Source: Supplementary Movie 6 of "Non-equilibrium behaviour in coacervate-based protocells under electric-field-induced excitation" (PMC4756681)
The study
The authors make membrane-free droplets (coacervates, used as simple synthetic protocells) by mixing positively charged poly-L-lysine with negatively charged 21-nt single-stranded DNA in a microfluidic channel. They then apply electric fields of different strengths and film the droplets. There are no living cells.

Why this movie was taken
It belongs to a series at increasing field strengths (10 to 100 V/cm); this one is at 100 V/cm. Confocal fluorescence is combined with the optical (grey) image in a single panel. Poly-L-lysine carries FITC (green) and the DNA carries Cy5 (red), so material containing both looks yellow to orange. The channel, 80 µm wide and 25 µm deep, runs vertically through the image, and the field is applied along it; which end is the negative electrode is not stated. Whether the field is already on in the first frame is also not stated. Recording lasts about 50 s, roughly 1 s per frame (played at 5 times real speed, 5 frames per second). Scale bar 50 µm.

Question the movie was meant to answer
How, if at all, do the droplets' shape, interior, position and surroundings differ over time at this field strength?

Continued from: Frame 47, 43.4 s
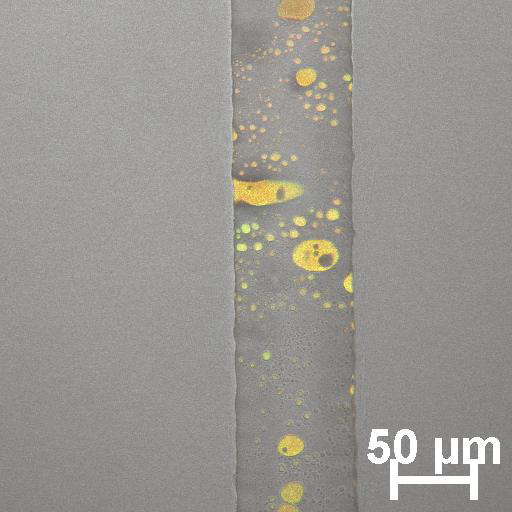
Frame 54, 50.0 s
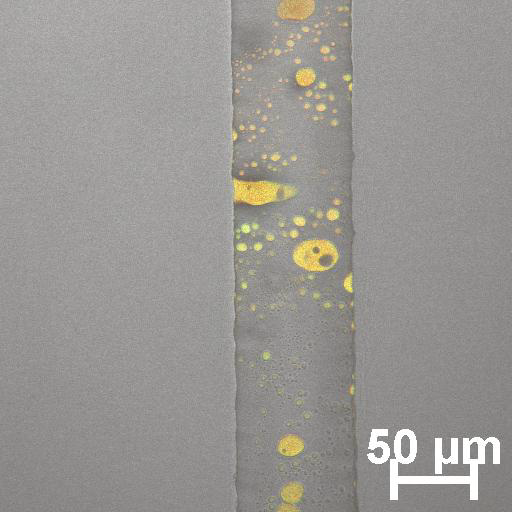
The coacervates keep relaxing without new foam, bursting or drift, and the largest free droplet now shows directly that its matrix is still fluid. Two small vacuoles sit side by side through 49.1 s, then become one rounder vacuole of about 4–5 µm in the same place by 50.0 s, almost certainly by fusion. The larger vacuole next to it persists, so coarsening continues but the droplet has not regained a solid interior about 20 s after the probable switch-off.

The wall-bound droplet draws its tip back steadily by about another 4 µm, still tapered and relatively poly-L-lysine-rich, as interfacial tension slowed by viscous matrix and wall contact would predict. Its tip pocket fades without an opening, perhaps losing dilute liquid or leaving the focal plane.

Toward the opposite end, the fine dark-rimmed droplets become somewhat larger and clearer, consistent with slow merging or ripening. The poly-L-lysine-rich beads stay put and separate, so shape recovers well before composition evens out between condensates.

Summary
Poly-L-lysine and DNA form these coacervates through exchangeable charge contacts, and interfacial tension rounds and fuses the resulting membrane-free liquid. The droplets, left over from the 70 V/cm run, stay compact until 2.8 s, then most vacuolate by 3.8 s and the rest by 4.7 s, most likely because the field switches on. The field probably drives ions and polymers unevenly, loosening pairing so that dilute liquid separates inside. Until about 28 s each droplet cycles on its own clock: vacuoles appear, merge into large cavities, then disappear within about a second. Shell openings at 13.2 and 16.0 s support venting, as when vacuoles in DNA liquid droplets pop at the interface (PMC10275875). Some cavities may only have been redistributed or left focus, since fields can stir liquid inside coacervates (PMC9372540). The fluid matrix closes again and also captures both small free neighbours, at 12.3 and 24.5 s. Meanwhile small condensates accumulate outside. At 29–30 s most droplets refill almost together, and foam and drift cease, so the field was probably switched off or weakened. Slow relaxation follows to 50.0 s, still incomplete in the largest free and wall-bound droplets.

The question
The movie answers clearly for appearance, partly for cause. Shape: near-round free droplets (0.0 s) widen across the channel, bulge and form lobes (13.2–27.4 s), then mostly round up (50.0 s). Interior: uniform matrix becomes repeatedly renewed vacuoles (4.7–28.3 s), then mostly refills. Position: all free droplets first drift toward one end, then reverse in turn: those near the opposite end after about 12 s, the largest at about 17–20 s (roughly 7 µm back), and the upper one last, after about 23 µm of travel. The wall-bound droplet's reach grows from about 19 to 57 µm (24.5–28 s) and relaxes to about 38 µm. Surroundings: sparse specks become many beads (19.8, 27.4 s) that remain at 50.0 s. The companion runs support this being a field effect: at 10 V/cm nothing vacuolates, while at 50 and 70 V/cm vacuolation starts after about 4 s and ends abruptly too, with far fewer beads. Field timing is still inferred and polarity is unknown.

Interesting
1. Poly-L-lysine-rich beads gather on the drift-trailing side of the wall-bound droplet from 21.7 s and persist at 50.0 s, while beads toward the leading end carry relatively more DNA than the droplets beside them. The field may fractionate the polymers into condensates of different composition. I am moderately sure: the beads differ from neighbouring droplets, but resting droplets, also at 10 V/cm, already show a weaker gradient of the same sign along the channel that may be optical. Calibrated FITC/Cy5 ratios, swapped dyes and reversed polarity would test it.

2. Droplets inflate and deflate reversibly within seconds, for example from 16 to 22 µm (13.2 s) and from 11 to 21 µm (21.7 s), somewhat like contractile vacuoles. They may take in outside liquid. I am fairly sure of the area change, less of volume. Fast three-dimensional imaging with an external tracer dye would show uptake.

3. The largest free droplet keeps vacuoles about 20 s after the probable switch-off, and two fuse at 50.0 s, although resets under the field took a second. Without the field, vacuoles may lack a quick escape route. They do clear eventually: a small vacuole left in this droplet at the end of the 70 V/cm run is gone by 0.0 s here. I am moderately sure; recording field timing, varying salt and measuring matrix viscosity by photobleaching recovery would test it.

